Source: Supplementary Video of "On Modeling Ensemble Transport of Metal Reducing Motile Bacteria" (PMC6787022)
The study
The authors film two metal-reducing bacteria, Geobacter sulfurreducens and Pelosinus strain JHL-11, in sealed micro-model chambers without imposed flow, extract the paths of single cells, and use them to build and test models of how a population spreads.

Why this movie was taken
It illustrates how cells are identified and tracked. It is the only supplementary video, and the text says it shows Pelosinus. Unlabelled cells, in the open part of a 20 µm deep chamber, are seen from above under bright light; cells are generally darker than the background. Software overlays are drawn on the grey image: red and yellow marks in the first frame, red lines and circles in the last. The paper does not explain the colours or symbols. Single panel: a round bright field on black. No clock or scale bar is visible in the frames shown. Pelosinus was filmed at 20X or 32X and videos were recorded at about 4 to 8 frames per second; the values for this movie, and whether every recorded frame is included, are not given.

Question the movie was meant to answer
Can individual cells be detected and followed from frame to frame, and what do their paths look like?

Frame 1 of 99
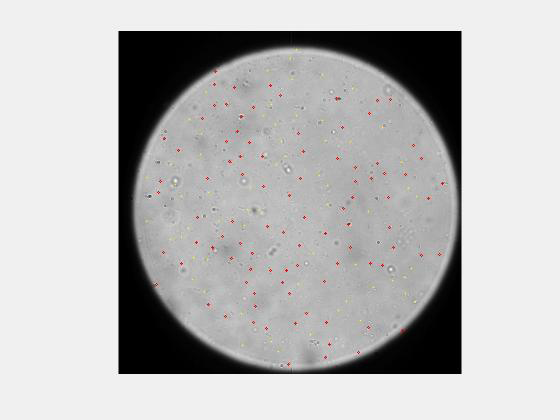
Pelosinus cells, anaerobic metal-reducing bacteria, are suspended in a sealed chamber 20 µm deep with no imposed flow, so any fast directed travel should come mainly from their own swimming. Another Pelosinus strain is a motile, spore-forming rod about 1.5 to 4.7 µm long (PMC6107796); such cells probably swim with flagella turned by ion-powered rotary motors. At this scale viscosity overwhelms inertia: a cell stops almost as soon as its motors do, and a non-swimming cell only jitters by Brownian motion or follows residual drift. Run lengths, turns and pauses therefore set how fast a population spreads and, in sediments, probably how well it reaches metals it can use as electron acceptors. Tracking will test whether single cells can be followed well enough to measure these behaviours.

At the start, the population is dispersed: about a hundred positions across the open chamber carry the stronger of two kinds of mark, whose meaning is not given, with no large aggregate or dense front. Dozens of the clearest dark bodies, and the large ringed ones, carry no such mark, so the most visible bodies are not necessarily the cells being followed; some could be debris or attached cells. The marks are therefore not a complete cell count. A single frame cannot separate swimmers from stalled, attached or dead cells; only their displacement over time can.

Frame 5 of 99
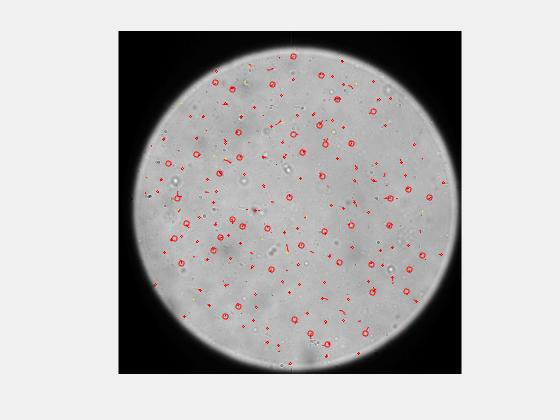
Pelosinus cells so far show only short displacements, which could be brief swimming or Brownian jitter. Over these few frames some tracked positions build straight or bent paths pointing in many directions, the longest about one and a half circle widths, while many others hardly shift. A fast shared flow would carry neighbours the same way, so it does not explain the longer paths; flagellar propulsion could, but so could a mismatch between neighbouring bodies. The ringed bodies stay in place, but if they are stuck to the glass they say nothing about flow in the fluid. The near-stationary positions could be paused, non-swimming or dead cells, or debris.

Four frame steps are too few to separate a short run from Brownian jitter or to measure turning. Some links are also doubtful: near the upper edge, a path extends away from a dark body that itself stays put, then vanishes, which suggests a mismatched detection. Circles appear at different places from frame to frame and their meaning is not given, so they cannot be counted as swimmers. No net spreading or gathering of the population is visible.

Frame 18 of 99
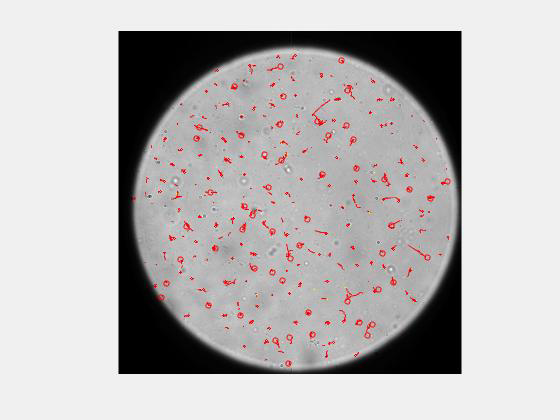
One Pelosinus cell may have held a swimming direction for a few frames, while most positions stay local. A long, gently curved path grows out of a short bent track in the upper half of the chamber, most of it between frames 14 and 18, with a circle partway along at frame 14 and farther out at 16. Brownian motion rarely gives such ordered steps, because it keeps randomizing direction; a flagellum-driven cell holds its heading until it turns or is slowly rotated. However, at frame 16 circles sit on the tip and on the bend at once, so if they mark current detections at least two bodies share this path. Its tip also approaches an already marked body, so the last link is especially doubtful. A straighter path near the right margin is weaker evidence: it forms between frames 8 and 9 by linking two positions that were already marked.

Most other paths thicken into compact scribbles, as expected for jittering or non-swimming cells, and also for detection noise. Older lines mostly stay drawn after they stop lengthening, so the denser overlay shows accumulated history, not rising motility. Headings remain mixed, with no net migration large enough to see.

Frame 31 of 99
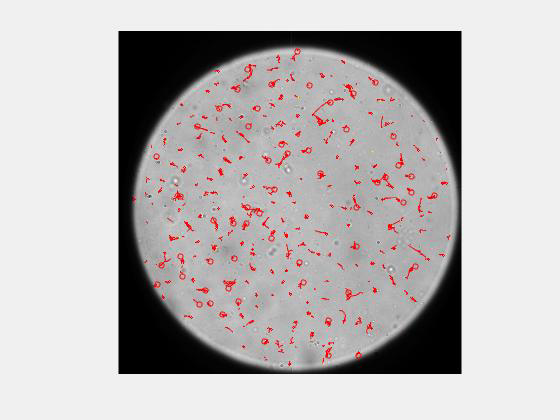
Most Pelosinus cells remain local, and the interval's clearest apparent run probably joins two bodies. In the upper left, a short straight path appears within about two frames (20 to 22), as a brief flagellar run would, but at frame 21 circles sit at both of its ends. If circles mark current detections, two cells were present there at once, and by frame 23 a circle is back midway along the path. The straight path near the right margin stops advancing, gaining only small steps near its end; its cell may have paused, left the focal depth or been missed.

The long curved path does not lengthen either, yet the tangle at its base keeps thickening. This also favours two bodies joined into one track over a single cell that left the tangle, although a cell could have returned.

Elsewhere, scribbles thicken in place, consistent with local jitter or detection noise. New paths point in mixed directions, so there is no evidence of collective migration. The large ringed bodies stay put, but fixed bodies cannot rule out slow drift of the fluid.

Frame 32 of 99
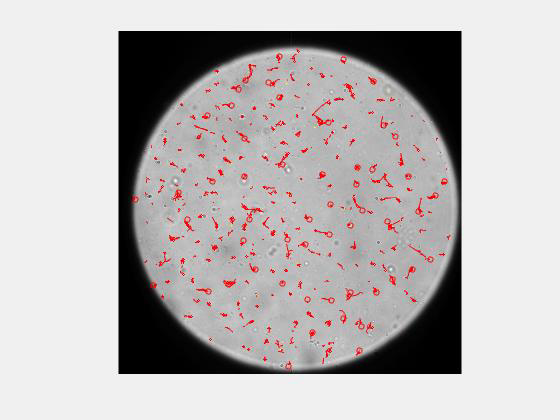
Pelosinus stays dispersed over this single step, and most tracked positions remain local, as expected from a few modest displacements on a mostly jittering or attached background. Right of centre, one short path extends obliquely by about a circle's width. That could be one swimming step by a flagellated cell, but a single displacement cannot separate propulsion from Brownian motion or detection error.

The tangle at the base of the long curved path now reaches sideways to a mark that was separate one frame earlier, while the curve itself does not grow. This supports the view that tracks here can join neighbouring bodies, although one cell shifting between them would look similar.

Circles move to different tracks almost everywhere while the underlying paths barely change. They may mark detections in the current frame, in which case many cells are probably picked up only intermittently, and gaps need not mean pauses. No shared drift or gathering appears.

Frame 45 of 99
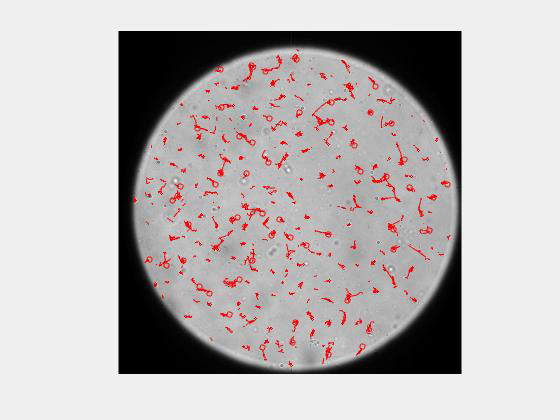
Most tracked Pelosinus positions stay local, and the longest new displacements are now hard to credit to swimming alone. Several new segments bridge scribbles that were already there: two left of centre join only at the end of the interval, a tangle on the right connects to a separate path below it, and the long curve reaches the marks beyond its tip. A flagellated cell could run from one spot and linger at another, but freely chosen headings should often end in open fluid too. Repeated endings on neighbours suggest links between different bodies, which would inflate apparent run lengths and spreading.

The short upper-left path that appeared at frames 20 to 22 only thickens, and at frames 42 and 45 it again carries circles at both ends, as two neighbouring bodies would. A different path farther toward the left margin gains an abrupt side limb by frame 38 and then changes little, which could be a real reorientation or another mismatch.

Taken together, the tracked positions shift toward the right margin by about a tenth of a circle's width over these 13 steps, while the fixed ringed bodies do not move. Suspended cells are therefore probably carried by a very slow shared drift, far too small to draw the long paths. No gathering or clear net spreading is visible.

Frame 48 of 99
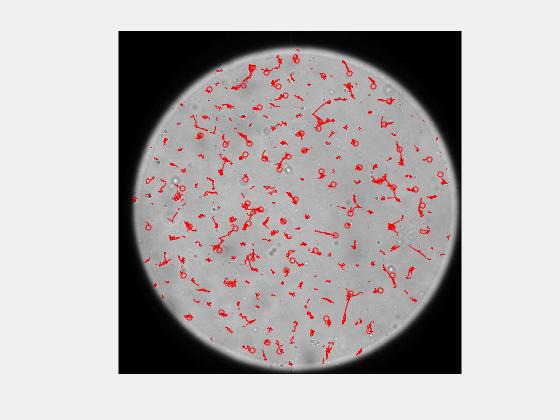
Most tracked Pelosinus positions remain local, and the one large displacement looks more like two bodies joined than a swimming run. In the lower right of the chamber, a long straight segment appears within a single frame step (45 to 46), linking a branched scribble to a curved path that already existed below it, then does not lengthen. A fast flagellar run could cover that gap. However, at frame 46 two circles sit on this joined track; if circles mark current detections, two bodies were present at once. A similar link forms left of centre by frame 48, between a tangle and the scribble beneath it.

A better swimming candidate lies just right of centre, where a straight path lengthens by about a circle's width along its existing heading and ends in open fluid. Its circle is absent at frames 46 and 47, so the cell was probably missed briefly rather than stopped. Large ringed bodies stay put, and no shared drift appears.

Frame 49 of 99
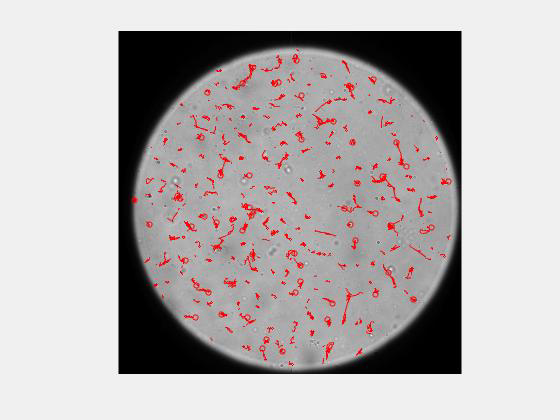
Most Pelosinus positions shift by no more than about a circle's width, so this step still looks like local jitter with perhaps a few swimming steps. The most path-like change is in a beaded arc below centre. Most of it was already drawn; the new part is its last stretch, which runs from a dense scribble to an isolated mark that was already there. Neighbouring detections joined together explain that better than one fast flagellar run.

The straight path just right of centre barely lengthens and loses its circle. That cell may have left focus or been missed, so this is not clear evidence of stopping.

The link from the left-of-centre tangle to the scribble below is no longer visible, and a small gap opens at the base of the long curve. Unless compression hid these thin lines, some drawn links are provisional matches that can be withdrawn. Displacements remain mixed, and any shared drift is too slow to see in one step.

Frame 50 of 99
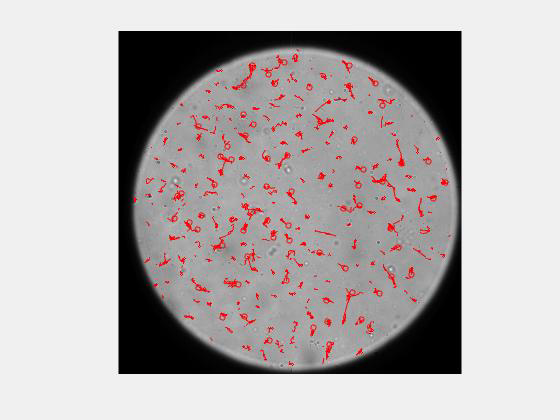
Pelosinus cells make only small local moves over this step, with no new long run, as expected if jitter dominates between occasional swimming bouts. The straight path just right of centre stays the same length and has no circle for a second frame. That does not show that the cell left: across the tracked positions so far, fewer than half of the circled places are circled again in the next frame, so a cell that simply paused could go unmarked for two frames.

If circles mark current detections, the T-shaped path in the upper left now holds two bodies, because circles lie on both sides of its crossbar. One cell cannot be in two places, so two neighbouring bodies probably share that drawn path, or their separate tracks overlap. The beaded arc below centre gains a circle partway along rather than at an end, which fits a separate local body better than a cell swimming the whole arc.

Small displacements remain mixed, and no population spreading is evident.

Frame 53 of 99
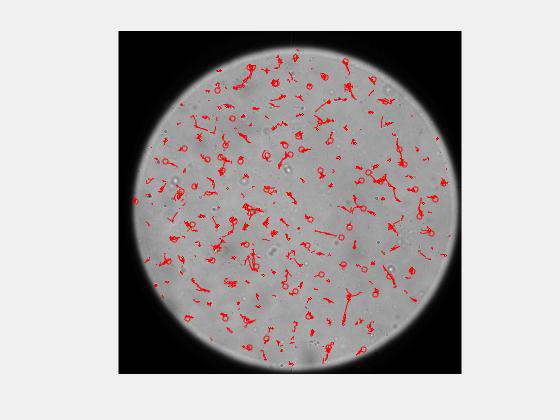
Most Pelosinus cells remain local, but one probable swimmer reappears. Just right of centre, the straight path stays without a circle through frame 52, then at frame 53 a circle sits slightly beyond its tip, on the same heading and in open fluid. A cell that kept swimming slowly while out of focus or undetected would do this, so the path's earlier halt probably reflects a tracking gap rather than stopped flagella, though a different cell could have entered there.

Other tracks still look mixed. The left-of-centre link to the scribble below returns by frame 52 as near-parallel strokes, more like repeated swaps between two bodies than one cell shuttling. The long upper-right path carries circles at or near both ends at frame 52, and by 53 the upper one lies partway down. A cell may be swimming along it, but a second body is probably present too. No shared drift or spreading appears.

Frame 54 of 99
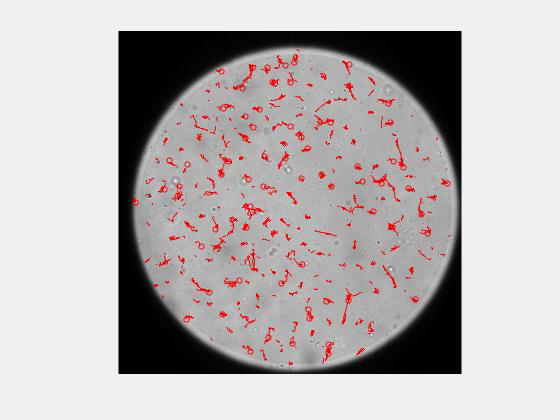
Pelosinus cells stay mostly local over this step, and the evidence that one swimmer had resurfaced gets weaker. Just right of centre, the circle beyond the straight path is gone and the path has not been extended to meet it. The detection at frame 53 could therefore have been another cell or a spurious hit, although a real swimmer missed for one frame would look the same. The faint dark body near the path's tip does not help: it has held exactly the same place since the first frame, so it is a fixed feature and not this cell.

Further right, the circle at the end of the branched track gives way to one on a small scribble already beside it, as expected if neighbouring bodies are detected in turn. On the long upper-right path, the lower circle stays near the base while the partway one vanishes and another appears off to the side, which weakens the idea of a cell swimming along that line.

Intermittent detection thus explains this step better than a burst of motility, and no net spreading appears.

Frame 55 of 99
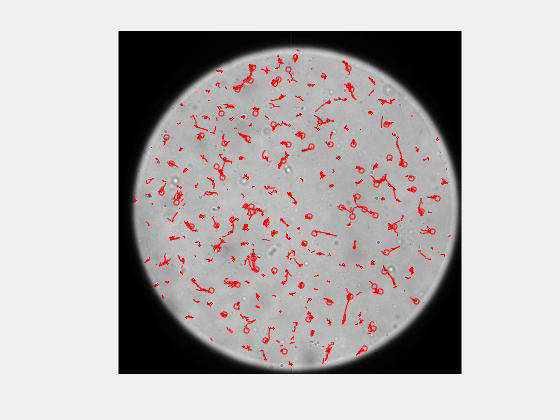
Pelosinus cells remain mostly local over this step, and the clearest change again exposes neighbours sharing tracks rather than a new run. Right of centre, a branched path with one marked cell beside it now links to that cell's scribble and carries about five circles at once. If circles mark current detections, several bodies occupy this one drawn network, so its full span is not any single cell's journey. The side branch of the long lower-right path has also come apart, again as a provisional match would.

The straight path just right of centre regains a circle at its end nearer the chamber centre but hardly lengthens. That end lies several circle widths from the detection two frames earlier, so a second body is at least as likely as one cell that swam back. The faint body beside its other end, and the bright body below it next to a track that has lost its circle, have both stayed in place since the first frame, so neither is a cell that has just moved or changed depth. No spreading appears.

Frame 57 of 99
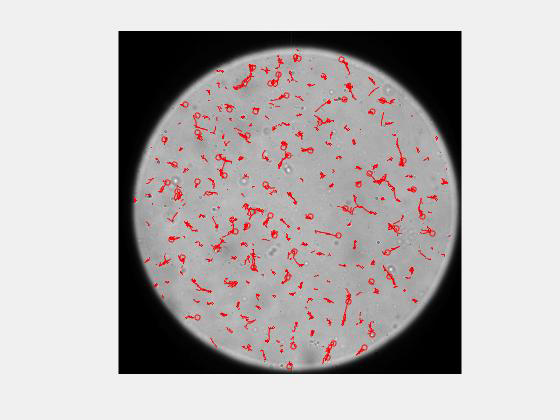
Pelosinus shows little new directed travel here, and two of its longest paths probably hold separate bodies at their ends. On the straight path just right of centre, the circle sits at the inner end at frame 55, is missing at 56 and lies at the outer end at 57, with almost no new length. A cell reversing its flagella could retrace the path, but it would have to cover several circle widths in two frames, much faster than this path grew earlier. The long upper-right path likewise carries its circle at the base, then near the top, then at the base again.

The branched path right of centre loses all its circles at frame 56, and only its inner end is marked again at 57. Several cells are unlikely to leave focus together, so missing circles probably reflect selective detection, not cell behaviour. No net spreading appears.

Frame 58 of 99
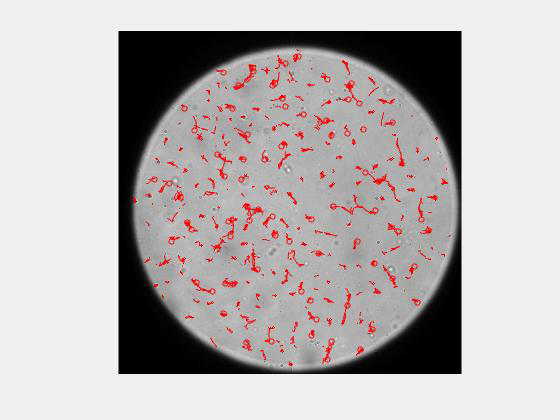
Pelosinus cells again make mostly short, local moves, with no burst of swimming. The clearest new displacement is at the inner end of the branched path right of centre, which lengthens by a little more than a circle's width into open fluid. A flagellated cell could have swum there, but one step is not a run, and a circle at the network's far end suggests a second body shares the drawing.

Just right of centre, the straight path loses its circle again. The dark body beside its outer end is the same fixed feature as before, so it does not show that the tracked cell lingers there; the cell may simply have been missed.

In the upper half, an oblique path loses about half its length. Cells cannot undo their past travel, so this again points to a discarded match. No shared drift is visible over one step.

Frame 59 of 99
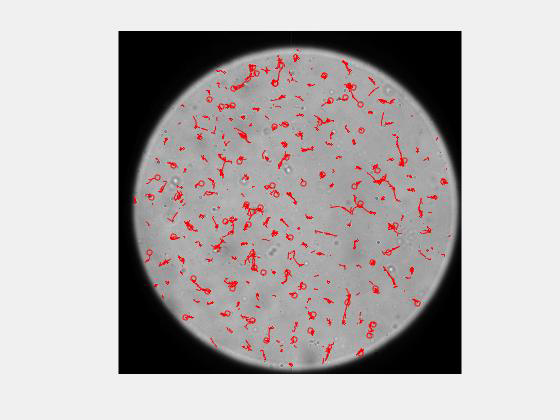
Most Pelosinus cells move only locally over this step, and last frame's best candidate for a swimmer does not become a run. Right of centre, the branched path keeps its inner extension but adds nothing. Both end circles vanish, and one appears at its central junction, several circle widths from either end. A cell could have paused, left focus or been missed, but a different body at the junction is likelier than a sudden dash back.

The largest new displacement is also doubtful. Near the upper edge, a straight link joins two scribbles, each of which carried its own circle one frame earlier, so two neighbours were probably matched as one cell. In the lower left, one path is circled near both ends in both frames, again suggesting two bodies that each shift slightly.

The straight path just right of centre stays uncircled and adds no length, so its cell is again unaccounted for rather than shown to be resting. No spreading appears.

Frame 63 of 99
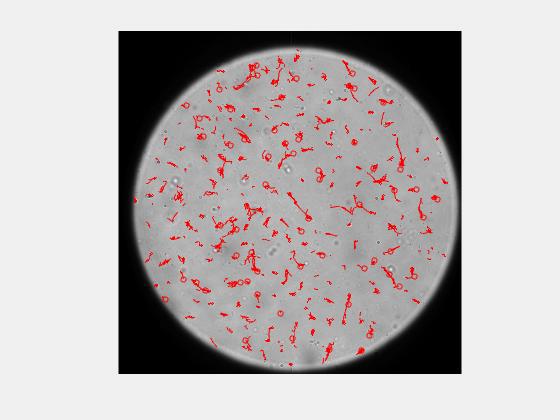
The most run-like change in this Pelosinus population, near the chamber centre, is probably two neighbouring cells joined rather than one swim. The path there lengthens along its existing heading by about a circle's width at frame 61, as a flagellated cell would make it, and by frame 63 it runs through to a scribble already present at frame 59. But at frame 60 the path and a spot beside that scribble are both circled, and at 61 one circle sits on the path's old tip while a second lies just ahead of it, within about a circle's width of the spot marked the frame before. If circles mark current detections, the first cell never left, and the new length was drawn toward its neighbour.

Just right of centre, the straight path loses its inner half by frame 61 and stays short. This further weakens that swimming candidate: the lost stretch was probably a discarded match.

Elsewhere, most cells remain local, and no net spreading appears.

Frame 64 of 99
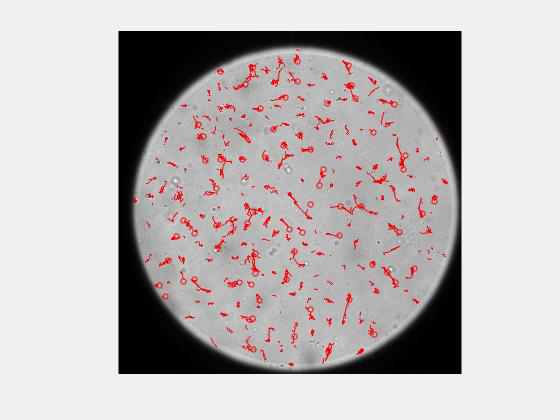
Pelosinus cells again make mostly short, independent moves. Just above and right of the chamber centre, two circled neighbours shift by roughly a circle's width in different directions: the nearer to the chamber's lower edge moves further that way, while the other moves sideways. Bulk drift would carry such close neighbours together, so separate swimming or Brownian motion fits better; one step cannot tell which. Just left of centre, a short path extends slightly along its heading, a modest swimming candidate.

The central path flagged last frame adds no length. Its end circle disappears, and an unlinked one appears in open fluid about two circle widths away, beyond a small side branch. That could be the same cell after a quick dash, but a separate detection is at least as likely.

Just right of centre, the straight path regains a circle at its outer end and barely lengthens, consistent with a lingering cell detected intermittently. The branched network now carries two circles, again suggesting shared tracks. No net spreading appears.

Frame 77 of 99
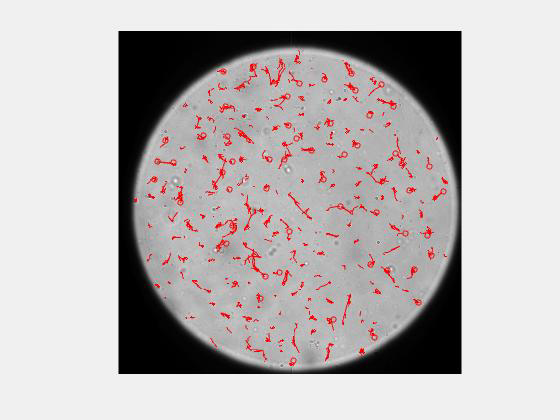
Pelosinus remains dispersed and mostly local through these 13 steps, and the largest new displacements again look like neighbouring bodies joined together. The stem of the upper-left T lengthens until it reaches a scribble already present at frame 64, and two separate scribbles near the lower edge become one path. A new V near the upper edge also reaches older marks. Freely swimming cells would not be expected to finish so often on neighbours.

The same holds below and left of centre. At frame 77 a tangle gains a limb of one to two circle widths with a circle at its end, as a short flagellar run might, but the limb passes through a small mark that lay beside the tangle from frame 64 on. A neighbour linked into the track is therefore likelier than a run.

Circles at frames 71 and 73 lie beside the central path's side branch, not far from frame 64's unlinked circle. This favours a separate body staying there over a dash.

Headings stay mixed, any shared drift stays within about a tenth of a circle's width, and no net spreading is evident.

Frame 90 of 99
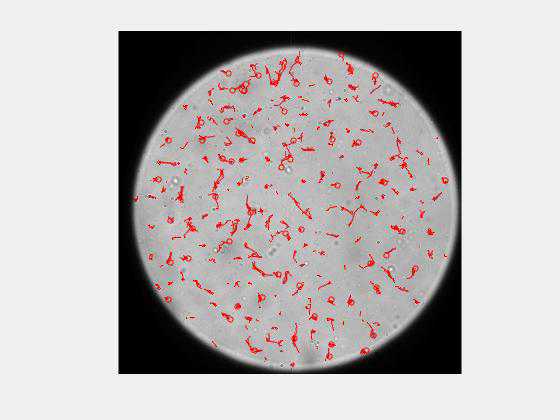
Pelosinus still shows mostly local movement, and the largest new limb is another join between marked positions. Right of centre, the branched path gains a downward limb of about two circle widths. A circle sits partway at frame 81 and at the far end at 82, as for a cell making a brief run, but the limb ends on a compact scribble that was already there at frame 77 and had been marked long before. A neighbour linked into this many-bodied network explains it better than a swim into open fluid, and the limb then stays much the same through 90.

Below and left of centre, the limb that formed at frame 77 now reaches a neighbouring spot. Both its end and that spot were circled at frame 77, so this too is probably a link between bodies. By frame 90 it has also separated from the tangle above.

Below and right of centre, the long lower stretch of a straight path disappears between frames 84 and 85, leaving a short stub, so even long drawn paths can be discarded or reassigned. The long central path barely changes, and no net spreading appears.

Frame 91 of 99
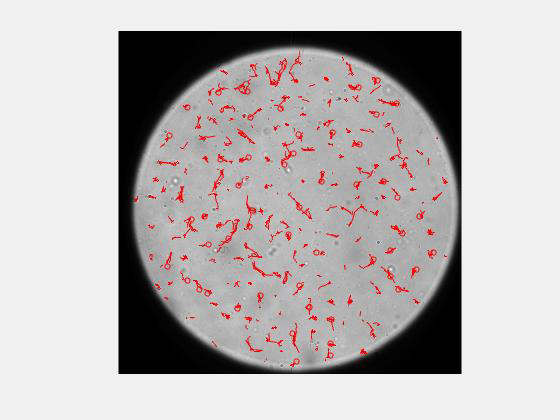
Pelosinus cells make mostly small local moves over this step. The downward limb of the branched path right of centre keeps its length and has no circle, which fits an established link between marks rather than a cell still travelling.

Just above the centre, three neighbouring circled positions shift by up to about a circle's width in the same general direction, toward the chamber's upper edge. If these are the same cells, that hints at a small local flow, but other nearby positions barely move or shift differently, so coincidental swimming or jitter is at least as likely.

Left of centre, two parts of a path that were apart one frame earlier rejoin, with a circle near the join, as a restored match would look. The limb below and left of centre that had separated from its tangle stays separate. Left of centre, one path is circled at both its middle and base, and a lower-left path gains two circles at once. Both probably hold two bodies. No net spreading appears.

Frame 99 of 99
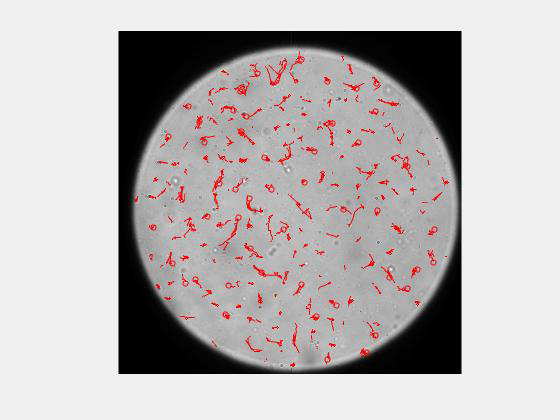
Pelosinus ends the movie still dispersed, with at most short bouts of swimming among mostly local movements. The clearest candidate is in the lower left, near the edge of the field: a short mark extends sideways into open fluid, and its circled tip advances in nearly the same direction at every step from frame 95 to 98, covering about one and a half circle widths with shortening steps. No other marked body lies in its way. A flagellated cell swimming and slowing would do this, though three steps cannot exclude chance jitter.

Above and right of centre, what looks like a run toward the chamber centre is a chain of three marks that were already there, linked at frames 92 and 93. Circles lie near both ends together at 93 and again at 98, so two neighbours share this path and it gives no evidence of a cell going out and reversing.

Several long paths come apart, including the upper-right one and the link just left of centre, supporting provisional matches. The possible local flow above centre does not continue.

So cells can be detected individually, but at this crowding their identities are uncertain. Run lengths taken from the full drawn paths would probably overstate swimming and spreading.

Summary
Pelosinus cells sit in a 20 µm deep chamber without imposed flow, so fast directed travel should come mainly from swimming; another strain is a motile rod (PMC6107796), and these cells probably use flagella. At this scale a cell stops almost as soon as its motors do, so population spreading depends on run lengths, turns and pauses. Cells start dispersed (frame 1). Most tracked positions then stay local: places circled in one frame are circled again nearby in later frames far more often than chance, even 20 to 40 frames on. By frames 5 to 18 a few positions build longer, mixed-heading paths. Many of these are neighbours joined together: a long link appears in one step (45 to 46), limbs at 77 and 82 run onto marks already there, and several drawn paths later shorten, split or vanish. Few candidates for swimming survive, the clearest being a short straight advance in the lower left at frames 95 to 98. Tracked positions also share a very slow drift toward the right margin, about 0.4 of a circle's width in 60 frames, while the fixed bodies do not move. The population ends dispersed at frame 99, without visible gathering or rapid spreading. Real durations are unknown because the frame interval is not given.

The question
The movie answers it partly. Individual bodies can be detected: frame 1 marks about a hundred positions, although dozens of clear dark bodies lack the main mark and most of those never move. Following cells is less certain. If circles mark current detections, as I suspect, fewer than half of the circled positions are picked up again in the next frame, so a missing circle says nothing about stopping. Most paths are compact tangles; fewer are straight, curved or branched. Brief, fairly straight extensions (frames 45 to 48 just right of centre, 95 to 98 in the lower left) fit swimming. Aligned sequences of two or three steps are only modestly more common than expected from local bodies being detected in turn. Identity often fails: one network carries about five circles at frame 55, two scribbles merge at 59, and the long lower part of a path disappears between 84 and 85. Run lengths from the full drawing would therefore probably be too long.

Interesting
First, most tracked bodies barely travel, yet as a group they drift slowly past bodies that stay fixed. This suggests that many are suspended, weakly moving cells rather than cells stuck to the glass. I am fairly confident of the drift but not its cause, which could be residual flow or settling in a tilted chamber. Killed cells or passive beads filmed in the same chamber would separate drift from swimming.

Second, mobility may still be uneven. A few positions extend while most do not, which could mean distinct motile and non-motile cells, or one population that pauses often. Confidence is low, because apparent runs and out-and-back paths (frames 55 to 57 and 92 to 99) can be explained by neighbours detected in turn. Diluted, fluorescently labelled cells filmed faster, with and without de-energized motors, would test it.

Third, the large ringed bodies and most clear unmarked dark bodies hold position from frame 1 to 99. I am confident they stay put, but not what they are: attached cells, spores (known in other Pelosinus) or debris. Focus stacks, a DNA stain and a spore stain would distinguish these.

